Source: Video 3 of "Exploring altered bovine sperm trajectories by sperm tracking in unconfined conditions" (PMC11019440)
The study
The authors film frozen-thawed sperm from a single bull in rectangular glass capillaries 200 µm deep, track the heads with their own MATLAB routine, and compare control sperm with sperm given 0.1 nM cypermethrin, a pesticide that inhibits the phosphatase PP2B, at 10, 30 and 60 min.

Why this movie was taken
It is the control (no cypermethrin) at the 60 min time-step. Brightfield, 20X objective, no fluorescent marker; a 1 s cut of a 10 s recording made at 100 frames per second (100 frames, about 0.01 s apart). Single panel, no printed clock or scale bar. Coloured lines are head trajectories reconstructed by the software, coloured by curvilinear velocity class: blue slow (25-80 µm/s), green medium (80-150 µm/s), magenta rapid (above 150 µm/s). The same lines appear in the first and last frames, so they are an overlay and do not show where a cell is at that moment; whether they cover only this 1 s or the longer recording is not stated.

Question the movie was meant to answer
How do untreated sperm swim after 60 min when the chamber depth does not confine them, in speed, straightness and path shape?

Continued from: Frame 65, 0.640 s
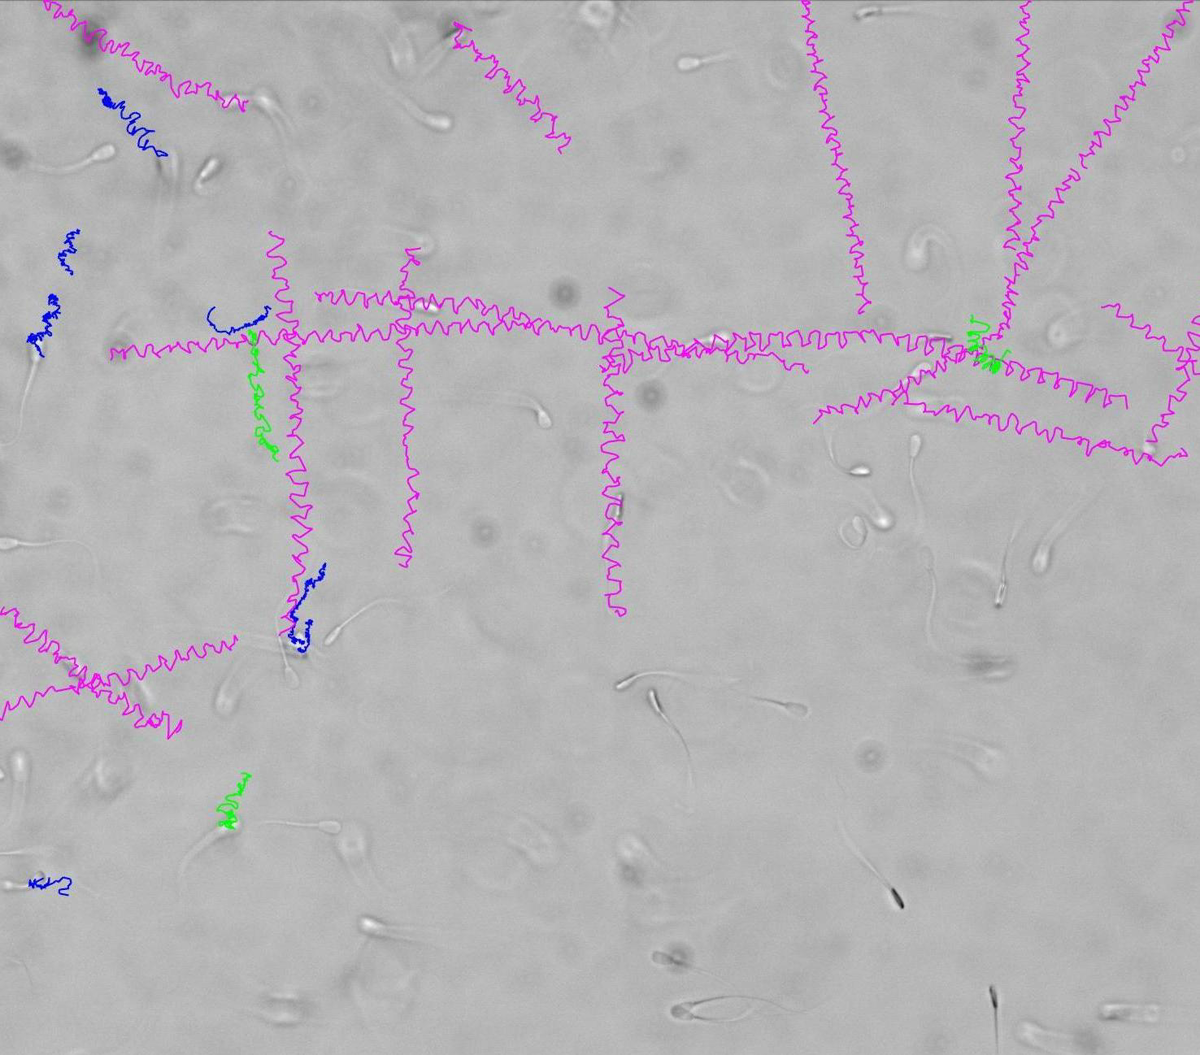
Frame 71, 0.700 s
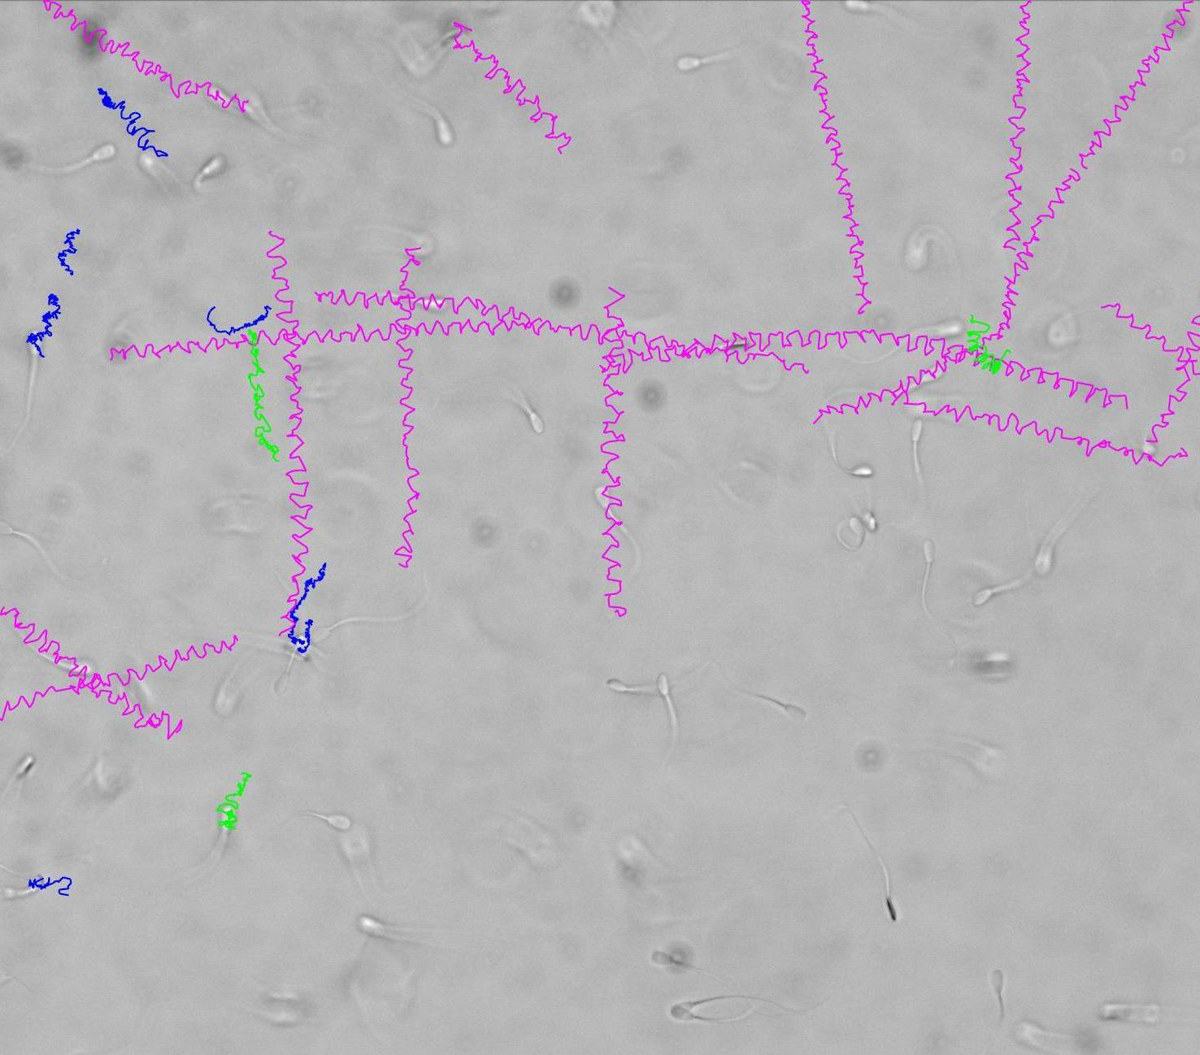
The swimming sperm keep rolling and beating even where their paths cross. The cell just below the pair turns from dark edge to face to dark edge in 0.03-0.04 s and gains about half a head length, bringing its head across the tail of the pair's left sperm by 0.670-0.700 s. Both are fairly sharp, so they are probably at similar depths and might touch, but neither stops. The left sperm narrows to an edge again at 0.690 s, near its 0.07 s rhythm, while its arched tail straightens. It gains about 0.6 head length from edge to edge, much as in its previous interval, so the crossing does not visibly slow it.

The farther-below cell repeats edge, fade, face, dark edge, now over about 0.05-0.06 s with clearer forward progress. A sperm right of the in-line swimmers swings its head through a wide angle, probably through a strong midpiece bend; one swing cannot establish a lasting turn. The pair's right sperm still sweeps its tail without advancing, which fits a tethered head or poor wave.

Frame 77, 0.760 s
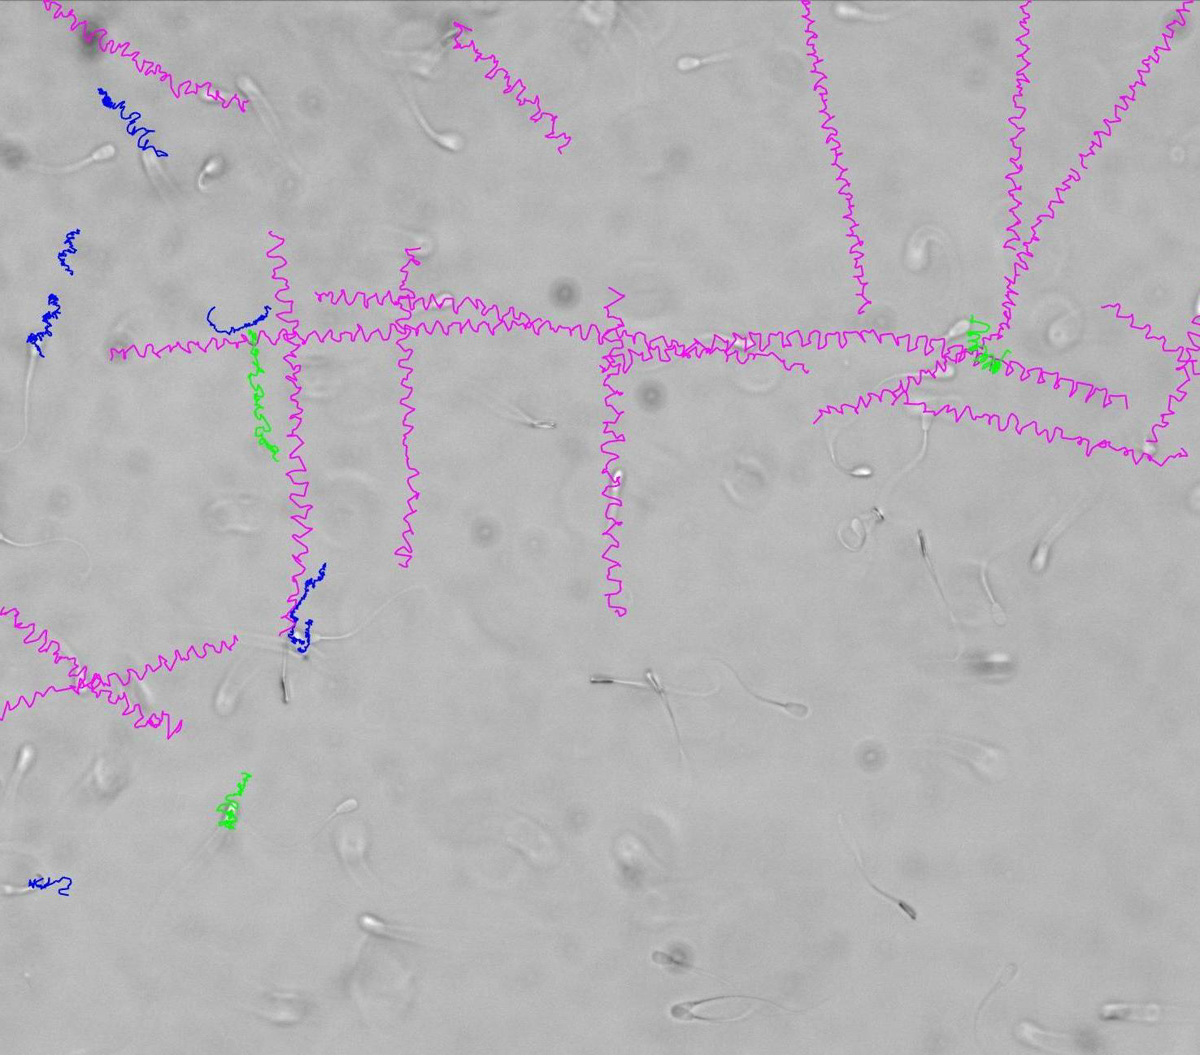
The swimming sperm complete about one more beat and roll, and the pair's left cell keeps its own timing: it reaches a dark edge again at 0.760 s, 0.07 s after the last, having gained at least half a head length. The cell just below the pair goes from a dark edge at 0.710 s to almost nothing at 0.730 s and back by 0.750 s with little net advance. Its tail stays partly visible, so head tilt or contrast reversal explains this at least as well as a depth excursion. It again sits across its neighbour's tail and neither stops.

The sperm on the rapid path crosses its head to the other side while moving along the path. The wide-swinging sperm right of the in-line swimmers swings again, its tail sharply bent by 0.760 s. This supports a strong proximal bend; in mammalian sperm, deep bends can accompany hyperactivation, but two swings cannot establish that here. The coil keeps its shape.

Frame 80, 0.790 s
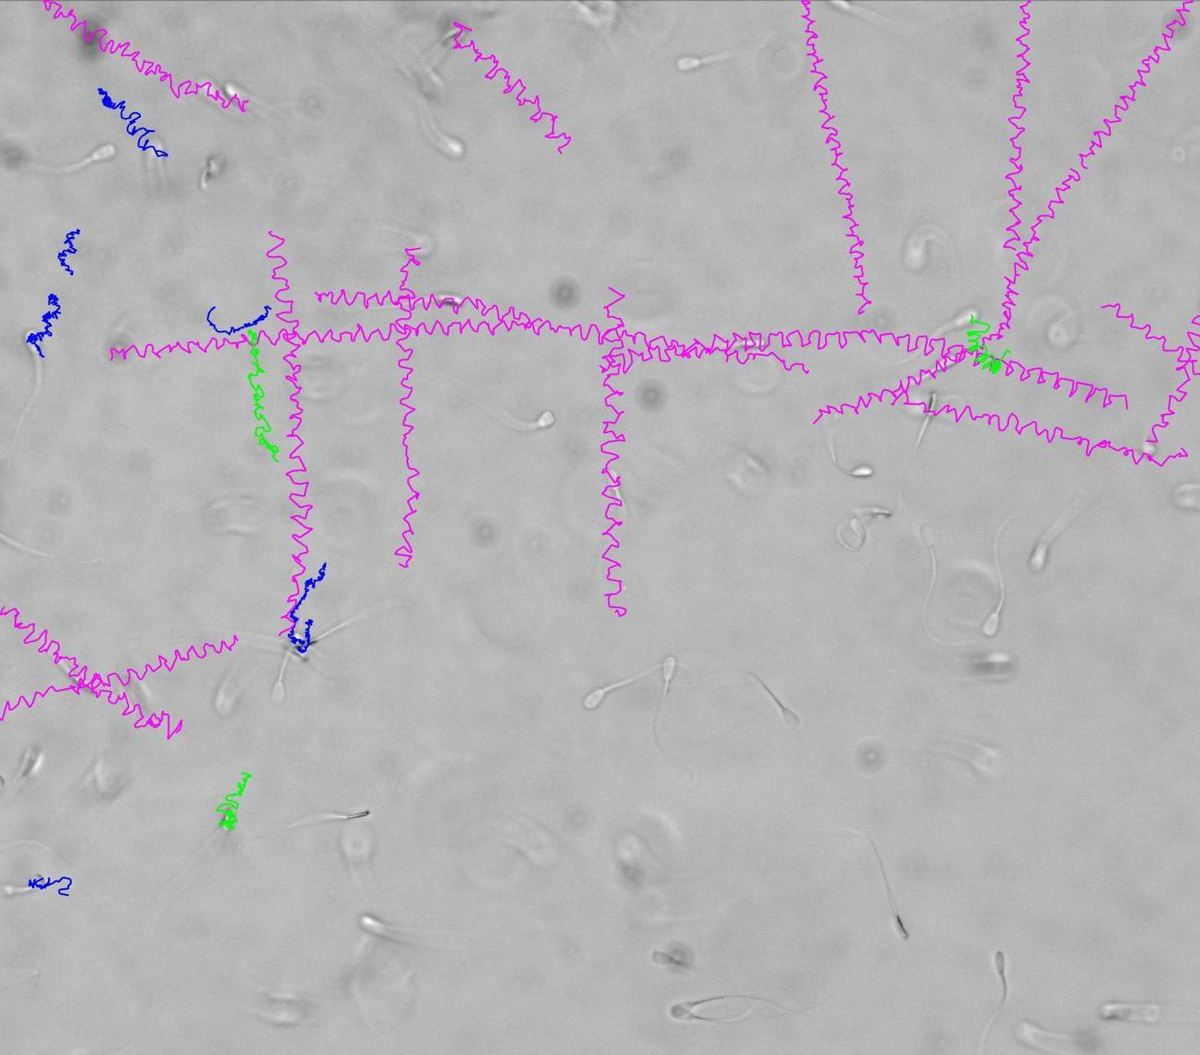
The swimming sperm are in about half a cycle here, and the pair's left sperm shows why one beat looks like a sideways step. Its head goes from a dark edge at 0.760 s through a narrow bright form to a broad face by 0.790 s, shifting more sideways than forward while its tail arches and then straightens. The cell lying across its tail opens to a face and pushes on by about half a head length, its own tail curving; the neighbour's tail still crosses its head at 0.790 s, so any contact slows neither visibly.

The cell farther below again runs edge, fade, face, edge in 0.03 s, its tail fading with its head, as a helical path would predict. The sperm whose tail was sharply bent at 0.760 s now has a long, shallow curve; a bend that so quickly relaxes or travels on gives no sign of a fixed kink.

Beside the coiled cell, the swimmer that had reached it earlier changes its head from a spot to a narrow edge, probably by tilting and rolling. The coil keeps its shape and still shows no beating of its own.

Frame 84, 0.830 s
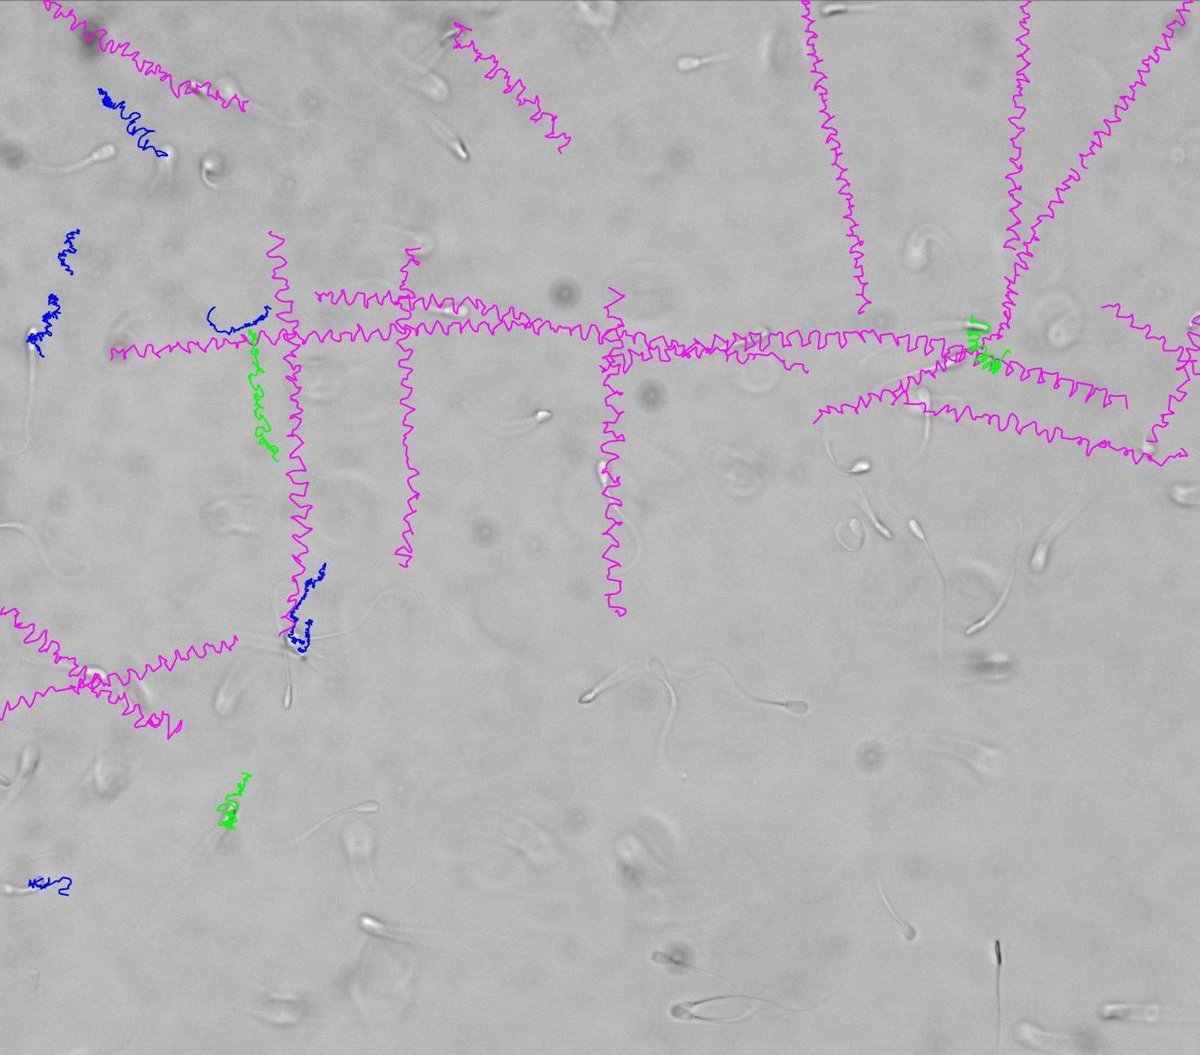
The swimming sperm swing their heads around as bends travel down the flagellum, and roll keeps its rhythm. The pair's left sperm reaches a dark edge again at 0.830 s, 0.07 s after the last, so its timing has held through several cycles. Its right partner turns its head through a wide angle while its tail goes from a fairly straight visible segment to a strong S shape. The head still gains little ground, so its wave is vigorous in projection and a merely feeble beat looks less likely than tethering, or thrust lost to sideways motion.

The cell crossing the left sperm's tail shows an edge at 0.800-0.810 s, then a pale face as its own tail bends. The overlap still does not stop it.

The swimmer beside the coil turns its small head from edge to face to edge in about 0.04 s and by 0.830 s trails a tail that is clearly separate from the coil. It is rolling like the other swimmers, while the coil shows no sign of beating.

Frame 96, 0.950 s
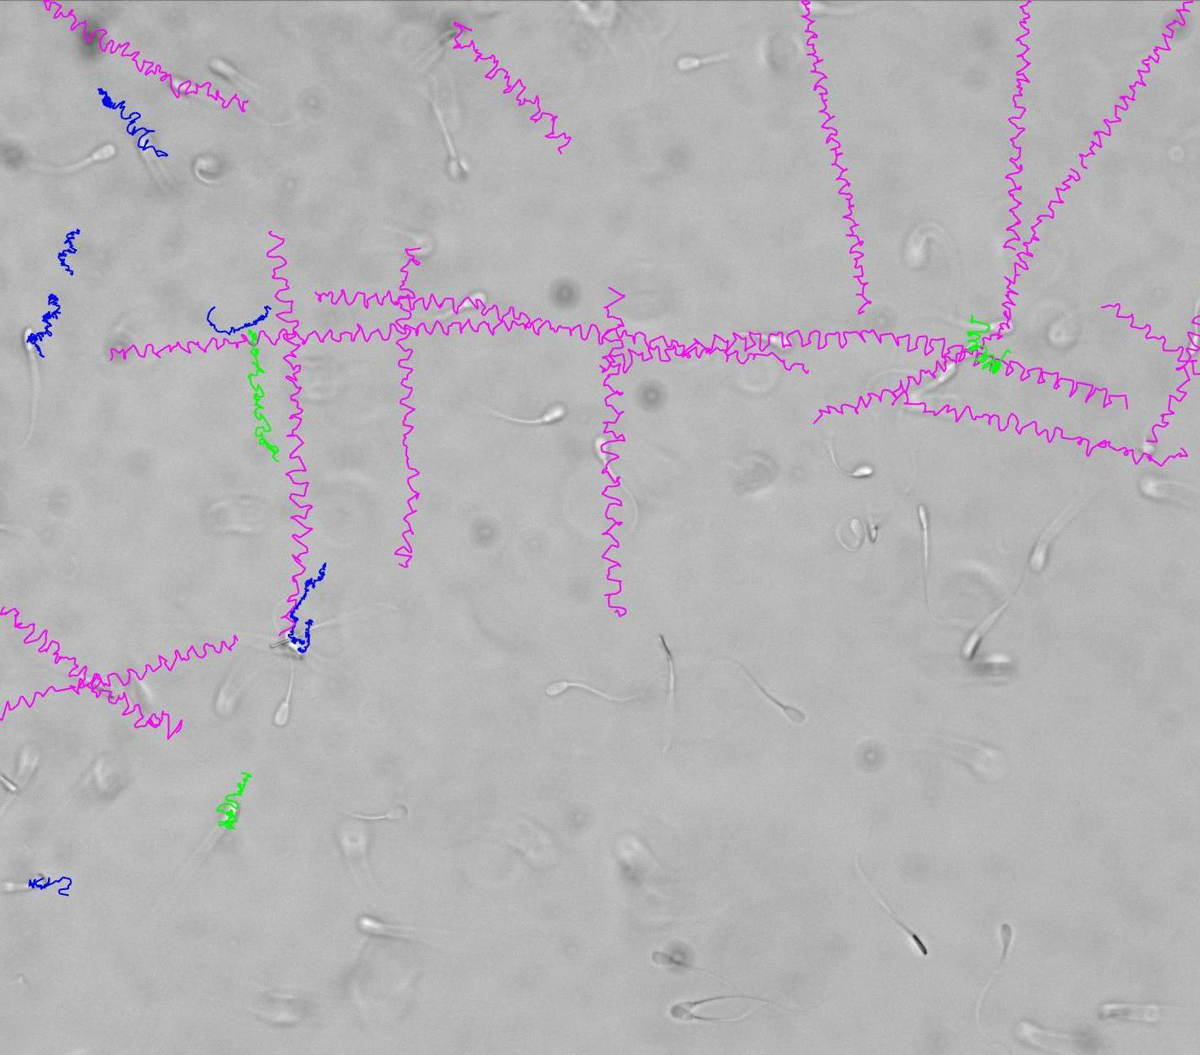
The swimming sperm run through about one and a half more cycles, and the pair shows how a vigorous beat can either propel a cell or be wasted. The left sperm goes from dark edge through a face to a dark edge again by 0.910 s, close to its 0.07 s rhythm, and gains about a head length. Its right partner's tail is steep at 0.870 s, flatter at 0.910 s and steep again by 0.930 s, a similar tempo, yet its head keeps a pale face and pivots almost in place. Missing both roll and progress suggests a head stuck by its flat side to a surface, though a brief edge could be missed and a near-planar beat cannot be excluded.

The cell just below the pair still rolls and pulls ahead by somewhat less than a head length, clearing its neighbour's tail by 0.950 s.

Beside the coil, the small head shrinks to a compact spot and loses its visible tail, probably by pitching along the line of sight. The coil keeps its shape.

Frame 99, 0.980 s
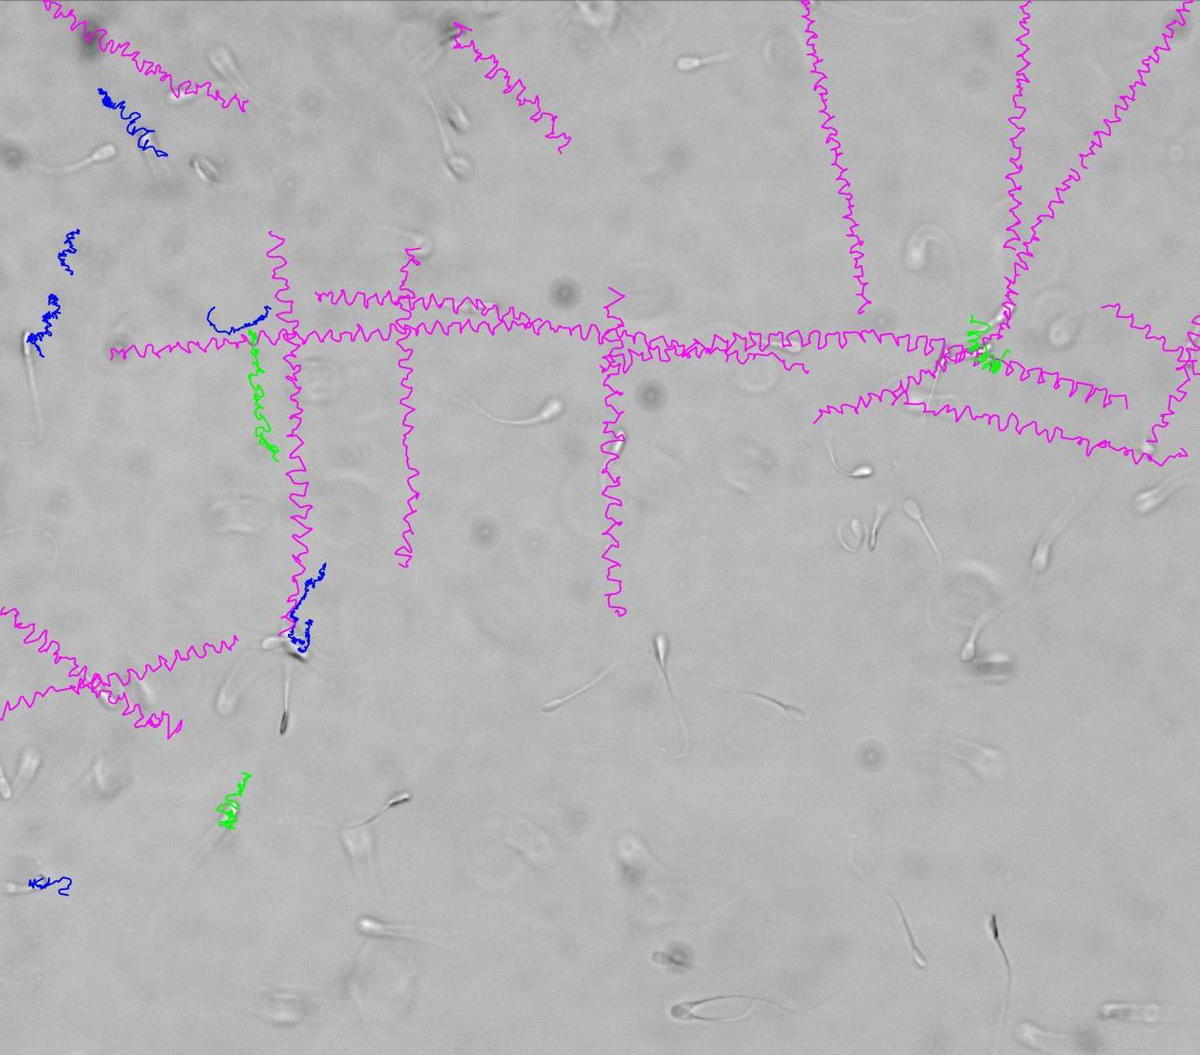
The swimming sperm pass through only part of a roll here, and individual cells remain out of step. Of two oppositely pointed neighbours, one opens from a dark edge at 0.950-0.960 s to a face by 0.980 s, while the other narrows from a face to a dark edge. The former follower of the in-line pair, now level with the coil, goes from a dark edge at 0.960-0.970 s to a face as its straight tail becomes S-shaped. The wide-swinging sperm behind it was edge-on slightly earlier, near 0.950 s, and also shows a face by 0.980 s, so even nearby motile cells roll at different phases.

The pair's right sperm again holds its pale face and position while its tail flattens, 0.07 s after the earlier flattening at 0.910 s. That supports a working flagellum behind a stuck head, probably surface adhesion. Beside the coil, the compact spot lengthens into a narrow head with a visible tail, as expected if that swimmer had pitched along the line of sight. The coil stays inert.

After 60 min, then, many untreated sperm still beat and roll, but only some turn this into steady progress.

